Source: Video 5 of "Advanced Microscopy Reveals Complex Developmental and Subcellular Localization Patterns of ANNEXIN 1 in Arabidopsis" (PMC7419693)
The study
The authors make Arabidopsis thaliana plants that carry ANN1, a calcium-dependent phospholipid-binding protein, fused to GFP and driven by the native ANN1 promoter (proANN1::ANN1:GFP). They follow the fusion protein in living seedlings with several kinds of microscope, in different organs, tissues and cell types.

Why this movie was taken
It is part of the description of ANN1-GFP during lateral root development. A lateral root on its parent root is filmed by light-sheet fluorescence microscopy, with the plant growing in the microscope chamber in culture medium. No treatment is applied. Green is ANN1-GFP, the only marker shown; brighter green means more fusion protein in the projected light path. There is one panel, and each frame is a maximum intensity projection of a Z-stack, so signals from different depths overlap. The printed clock runs from 0.0 to 11.0 h over 67 frames, about 10 min per frame. Scale bar 50 µm.

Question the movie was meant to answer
Where is ANN1-GFP found in a growing lateral root, and does its distribution change over time?

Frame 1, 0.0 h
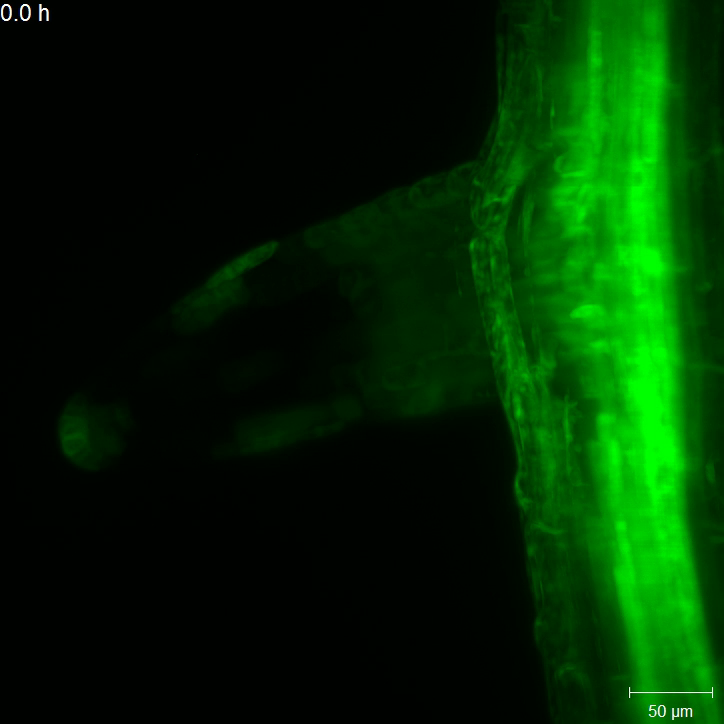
A young lateral root has already broken out through its parent root, extending about 250 µm into the medium, so organ initiation is over and tip growth is the process to follow. In Arabidopsis, lateral roots arise from pericycle cells next to the vascular tissue and push through the overlying endodermis, cortex and epidermis. Once emerged, a meristem supplies cells that later elongate and differentiate, while the root cap shields the tip and continually renews and sheds its outer cells. ANN1 binds phospholipids when calcium rises and has been linked to membrane trafficking and calcium signalling. Because its own promoter drives the fusion, the signal reports both where the gene is expressed and where the protein accumulates.

At the start, ANN1-GFP is strongly uneven. The parent root is brightest along its central region, although overlapping depth in the projection probably adds to this. In the lateral root, the protein marks a small group of cells at the extreme tip, probably columella root cap, and elongated surface cells on both flanks, possibly lateral root cap or epidermis. The probable meristem between them is nearly dark, and the base is weakly labelled. The film will test whether this pattern persists as the root grows.

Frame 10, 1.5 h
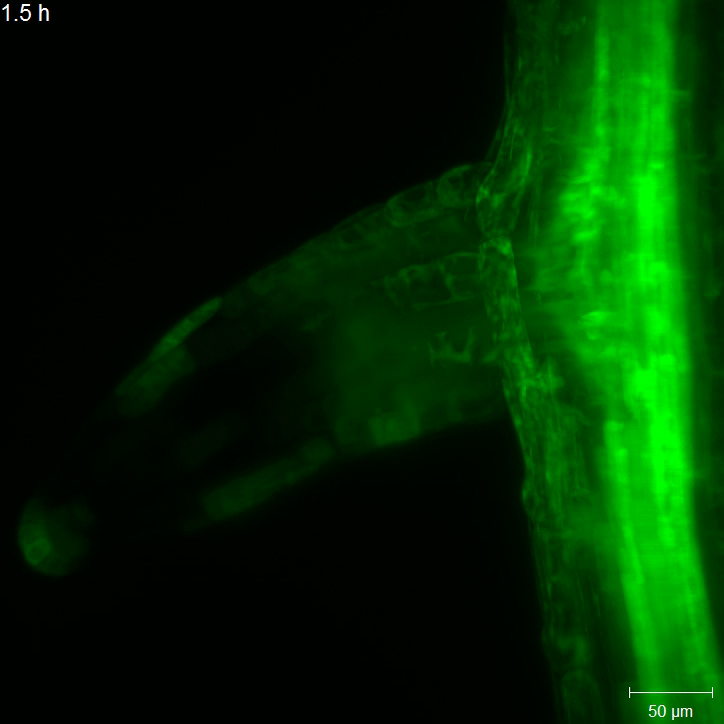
The lateral root is lengthening and bending. It gains roughly 50 µm in 1.5 h, and its tip swings steadily toward the lower side, probably gravitropically, though the frames do not show the gravity direction. The labelled flank cells travel with the tip while their distance from the base grows, so most of the new length comes from cells expanding behind them, as expected for an elongation zone driven by turgor and wall loosening.

In that expanding base, ANN1-GFP now outlines individual cells, with thin strands crossing some of them. The outlines strengthen gradually from about 0.5 h. Large vacuoles probably confine labelled cytoplasm to the cell edge and to transvacuolar strands; rising ANN1 could add to this, as could better optical exposure. Parent surface cells reshuffle their strands between frames, consistent with cytoplasmic streaming. The tip cells stay labelled and the probable meristem dark, so the original pattern persists during growth.

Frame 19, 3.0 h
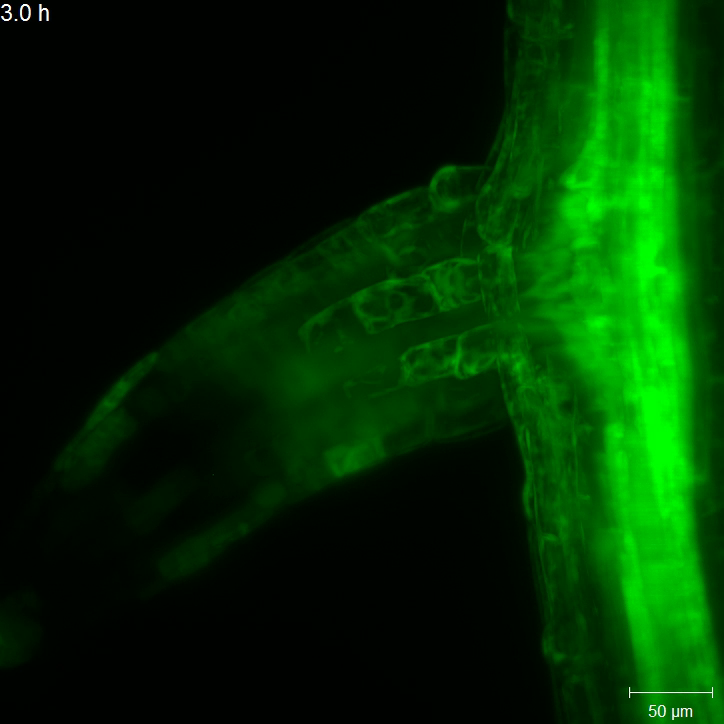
The lateral root keeps elongating, and its oldest epidermal cells are accumulating or exposing more ANN1-GFP as they mature. A labelled cell partway along the lower flank moves about 30 µm from its earlier position, the flank cells nearer the tip 45-55 µm, and the tip at least 60 µm. This graded displacement indicates expansion spread along the basal half.

Two separate surface files now stand out, with dimmer tissue between them. Label appears first next to the parent root, then in successive cells toward the tip, following cell age. This strengthens the case for rising ANN1 during differentiation, although the root shifting into better optical view could contribute. In Arabidopsis, hair and non-hair files alternate, so this may be a cell-type difference; neither file bears a hair yet. On the upper flank, however, a cell beside the parent root has swelled outward into a distinct rounded bulge by about 2.8-3.0 h, probably the first root hair initiating. Labelled strands around large dark vacuoles rearrange between frames, probably through cytoplasmic streaming.

The probable meristem stays dark. The tip is leaving the field, so its apparent dimming cannot be read as protein loss.

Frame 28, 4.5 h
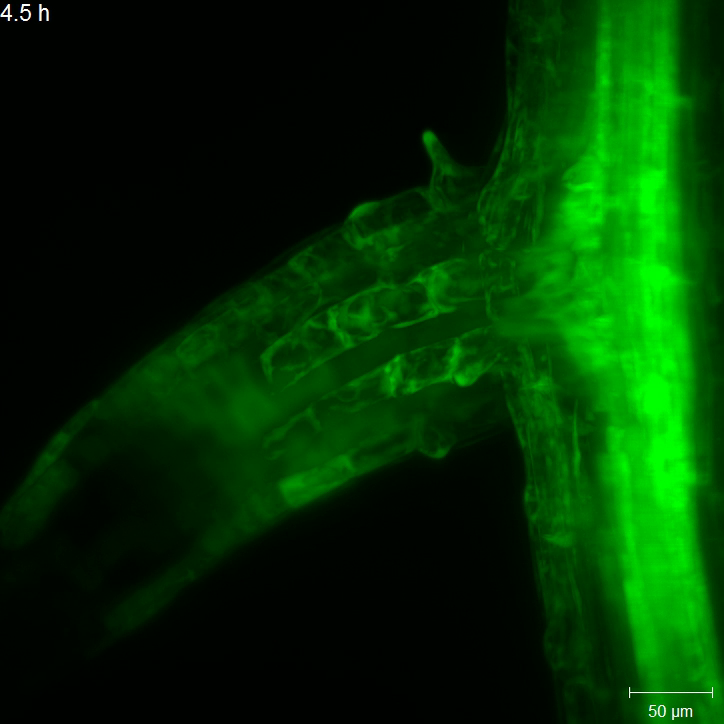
The lateral root's older epidermis has begun making root hairs. The rounded bulge near the base narrows into a point by about 3.7 h, carries a bright ANN1-GFP apex by 4.0 h, then extends outward at roughly 25 µm/h. Cytoplasm and exocytic vesicles gather at the apex of growing hairs, where calcium is highest (PMC7504304), and plants lacking ANN1 lose a calcium conductance from the hair's apical membrane (PMC4844307). ANN1 may therefore be recruited there, but dense cytoplasm alone could brighten the tip. A neighbouring cell closer to the root tip and another on the opposite flank also bulge, as expected when hair initiation follows cell age.

Root elongation continues: one labelled flank cell stretches from about 35 to 50 µm, while cells nearer the tip travel about 45 µm. Label becomes distinct farther along the lower surface file, which also bulges near its base and so is probably a hair file. The root tip has left the field by about 4.0 h; the part of the dark zone behind it that is still in view stays nearly unlabelled, but the distal meristem can no longer be followed.

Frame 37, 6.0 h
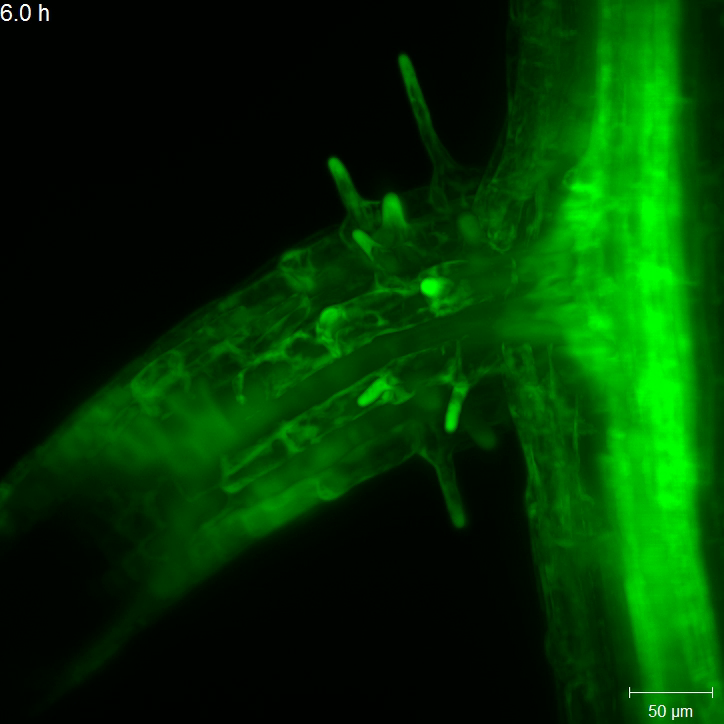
The lateral root's epidermis is now making hairs one cell after another, and those cells have nearly finished lengthening. The oldest hair adds about 50 µm (roughly 33 µm/h), and several more emerge, while their bases stay almost fixed and labelled cells nearer the root tip still travel 25-35 µm. This fits a switch from expansion along the root axis to tip growth.

Both strongly labelled surface files now bear hairs: a second one appears in the lower file by about 5.3 h, and one in the upper by about 5.7 h, with the next cell tipward bulging by 6.0 h. The dim strip between them has none, supporting hair and non-hair files that differ in ANN1.

ANN1-GFP fills short hairs but stays strongest at the apex of the longest one, where its shank is dimmer, probably as the vacuole enters. Hairs pointing along the viewing axis may look extra bright in projection. At the edge of the formerly dark zone, small, nearly square cells gain faint outlines from about 5.5 h, through rising ANN1 or better optical exposure. With the tip out of view, the meristem itself cannot be judged.

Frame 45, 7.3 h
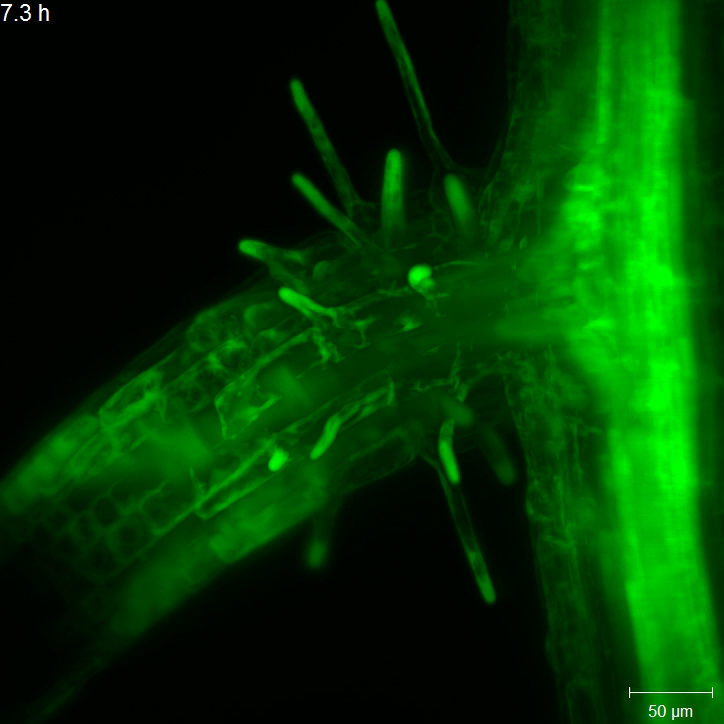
Several young epidermal cells switch from bulging to sustained tip growth, and ANN1-GFP changes place as they do. In the upper hair file, one bulge is first a labelled rim around a darker interior; by about 6.5-6.7 h the protein is concentrated at its apex, and a hair extends by 7.2 h. The next hair cell tipward in the lower file follows, with a bright apex by about 6.8 h. Cytoplasm and secretory vesicles probably collect there before extension, though ANN1 may also bind calcium-rich apical membranes.

Established hairs elongate by roughly 25-40 µm/h. The longest lower hair keeps a labelled apex while its shank becomes dark between thin edges, strengthening the case for vacuole entry. Labelled cells nearer the root tip still move about 25-30 µm away from the base, so axial growth continues there, though at roughly 18-24 µm/h.

More of the small cells farther tipward become outlined, and their outlines sharpen, through either rising ANN1 or better optical exposure. They stay short, so they probably lie at the start of the elongation zone.

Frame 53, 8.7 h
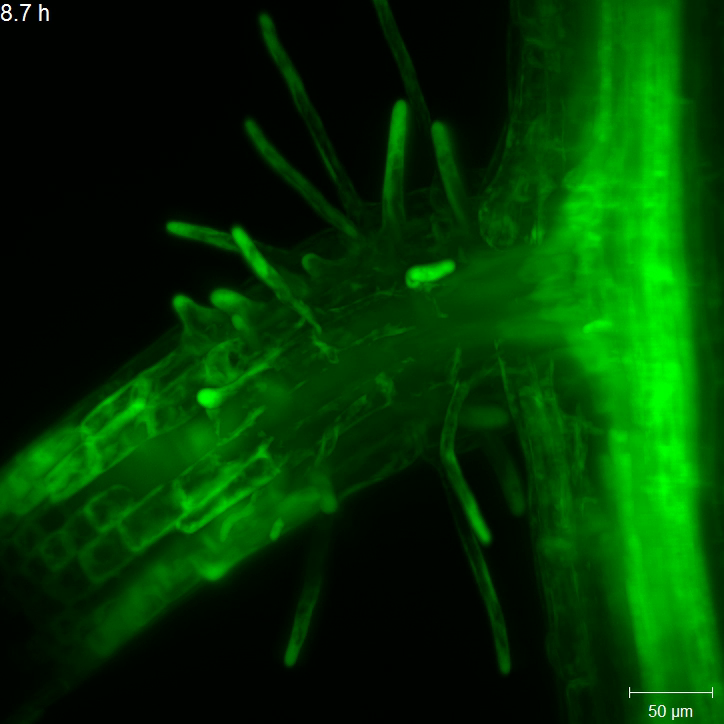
The zone of hair initiation keeps moving toward the root tip as successive epidermal cells mature. In the upper hair file, a cell that was only outlined at 7.3 h gathers ANN1-GFP at its end nearest the root tip by about 8.2 h. At 8.3 h the label forms a rim around a darker centre, and by 8.7 h a compact bright bulge sits there, the same rim-then-fill sequence seen in the earlier bulge of this file. In Arabidopsis, hairs form at this end of the cell, where ROP GTPases mark the site before outgrowth (PMC4688357). ANN1 may join them, or simply fill the dense cytoplasm. Two flank cells also turn from rounded swellings into hairs with labelled tips.

Most established hairs extend by about 30-45 µm (roughly 20-30 µm/h), one by about 60 µm. Epidermal cells just ahead of the hairs advance about 13 µm and small cells farther tipward 18-20 µm, down from about 23 and 31 µm in the previous interval, so axial growth is slowing here. The visible stretches of two lower-file hairs shorten together at 8.2 h, return, and shorten again at 8.7 h. Such joint flicker points to hairs crossing the limit of the imaged depth, not to retraction.

The small cells tipward are now clearly outlined, extending the maturation-linked rise in ANN1, although better optical exposure could contribute.

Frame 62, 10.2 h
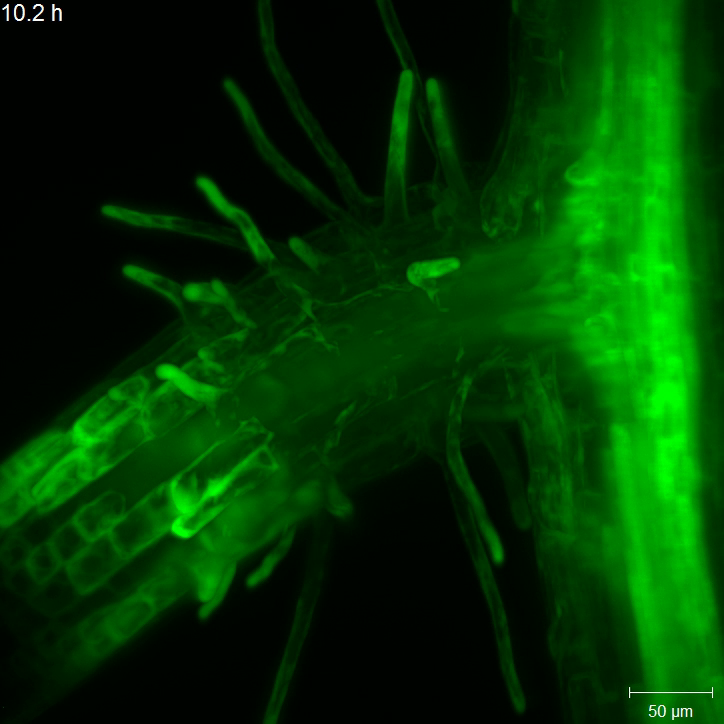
The root's epidermis extends its sequence of hair initiation by another cell: the bulge that gathered ANN1-GFP by 8.7 h becomes a hair about 30-35 µm long. Its apex advances roughly 20 µm/h while its base stays nearly fixed, supporting that bulge as a true initiation site. The two lower-file hairs whose label flickered come back into view from about 8.8-9.0 h, so they had not retracted.

In the lower hair file, a cell concentrates ANN1-GFP at its end nearest the root tip. Its label fluctuates at first, then builds into a thick strand and a bright corner from about 9.5 h. Streaming cytoplasm is probably collecting there before outgrowth, although no hair has emerged and membrane recruitment of ANN1 remains possible.

Growth now differs with hair age and position: several hairs still gain 18-27 µm/h, while one near the base slows to about 9 µm/h. Young hairs are labelled throughout, whereas the longest have dark cores, consistent with advancing vacuoles. The small outlined epidermal cells move only about 6-12 µm in 1.5 h, so little axial expansion remains behind them. They brighten even as the parent root dims slightly, so their gain is not a general rise in image brightness.

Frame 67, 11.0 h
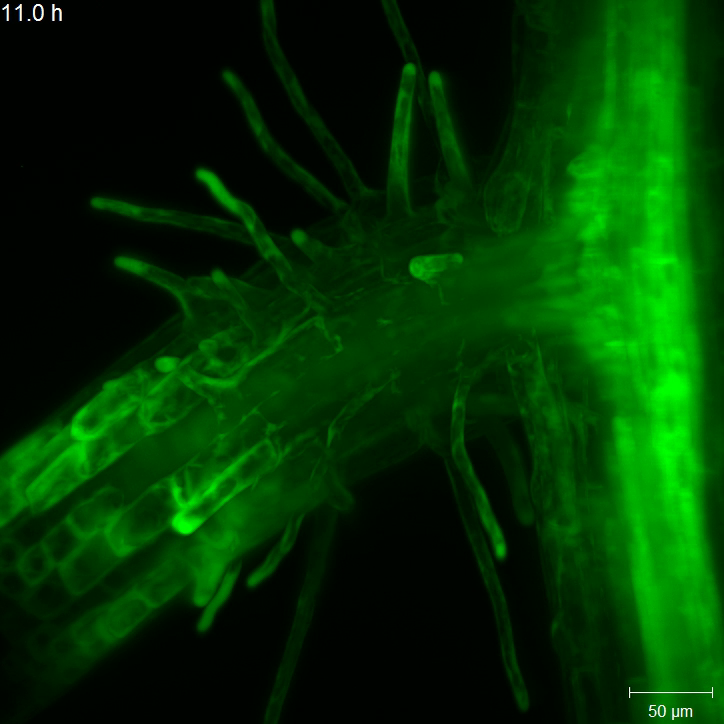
The tipward-end accumulation in the lower-file cell becomes a likely hair bulge, but not by steady build-up. Around 10.3-10.7 h the bright corner partly disperses into a rim around a darker interior, while cytoplasmic strands rearrange; a compact, strongly labelled dome then appears by 10.8 h and is still there at 11.0 h. Two bulges in the upper hair file also passed from rim to filled before their hairs extended. Streaming probably delivers ANN1-rich cytoplasm to a site already chosen for outgrowth; apical membrane binding remains possible.

Several older hairs now advance only about 4-10 µm in 50 min, at most roughly 12 µm/h, even as small shifts of the root blur the estimate. The thick upper-flank hair that was labelled throughout hollows out: ANN1-GFP still fills its apex but is confined to the edges of its shank, as expected when the vacuole follows the advancing cytoplasm. In another slowing hair the apex is no longer brighter than the mid-shank, perhaps because the apical cytoplasm disperses as growth ends. The young upper-file hair shrinks to a bright spot, probably because its shank leaves the imaged depth.

Over the film, ANN1-GFP signal rises in maturing epidermis, fills young hairs, then withdraws from the core of their shanks. The later root tip remains unseen.

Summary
The emerged lateral root grows by cell expansion behind its tip, then converts maturing epidermal cells from axial expansion to hair growth. From 0 to about 5.5 h labelled flank cells are carried away from the base at roughly 30-37 µm/h, and early on the root bends, probably gravitropically. ANN1-GFP first marks the tip, probably columella, and flanks, with little signal in the probable meristem. From about 0.5 h it outlines basal epidermal cells, and by 3.0 h two surface files, around large vacuoles. A bulge distinct by 3.0 h becomes a hair from about 4.0 h, and initiation then spreads tipward, cell after cell, until 11.0 h. Hairs grow about 20-40 µm/h, several slowing late, while axial movement of the small cells in view falls from about 24 µm/h (6.0-7.3 h) to 5-8 µm/h (after 8.7 h). Bulges pass from a labelled rim to a filled dome before extending. In longer hairs the shank core darkens, probably because the vacuole follows. Cytoplasmic streaming probably rearranges the labelled strands.

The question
The movie answers partly. ANN1-GFP is found in the probable root cap and flank cells (0.0 h), maturing epidermis, especially hair-bearing files (3.0 and 6.0 h), and root hairs. The apex of long growing hairs is about 1.5-2.3 times brighter than the shank (6.0-8.7 h); by 11.0 h this difference has gone in at least two hairs. The parent root's central region stays bright, though it dims by about 14% after 7.3 h. Distribution therefore changes with cell age: label appears in successive cells, then relocates within them during hair outgrowth. Hair relocation is clear. Rising protein level is less certain: small tipward cells brighten by roughly half or more from 6.0 to 10.2 h while the parent root dims, so image brightness did not simply rise overall, but local exposure and depth could still contribute. Later tip and meristem patterns are unanswered, since the tip is cut off from about 2.5 h and gone by about 4 h, and projection prevents firm assignment of inner tissues.

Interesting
Hair-bearing files carry more ANN1-GFP than the dim strip between them (3.0-11.0 h), and brighter and dimmer files also lie side by side in this line's primary root (Supplementary Video 1). ANN1 may belong to the hair-cell programme. I am moderately confident of the difference, but not its cause. Quantifying single optical sections in wild type and hair-patterning mutants (*wer*, *cpc*), against a ubiquitous cytosolic marker, would test it.

ANN1-GFP gathers at hair sites and apices, and in one cell partly dispersed to a rim at about 10.3-10.7 h before a dome appeared. Plants lacking ANN1 lose a calcium conductance at hair apices (PMC4844307), so it may act at that membrane, or simply follow dense cytoplasm. Apical enrichment during fast growth is clear; recruitment is a guess. Ratio imaging with free cytosolic fluorophore, a calcium reporter, and calcium-binding-deficient ANN1 would separate these.

By 11.0 h, short, outlined epidermal cells lie next to cells making hairs and hardly lengthen: two points about 24 µm apart at 7.3 h are about 25 µm apart at 11.0 h. Hair cells are also short, about 70 µm between successive hairs, against about 135 µm for a hair cell of the primary root (Supplementary Video 4), whose hair grew at about 65-70 µm/h. The elongation zone may be shortening, perhaps from chamber or light stress, or young lateral roots may simply make short cells. I am fairly confident of the slowing, but not of its cause, because the tip is unseen. Tip-tracking under lower illumination, with cell-length profiles, would test it.

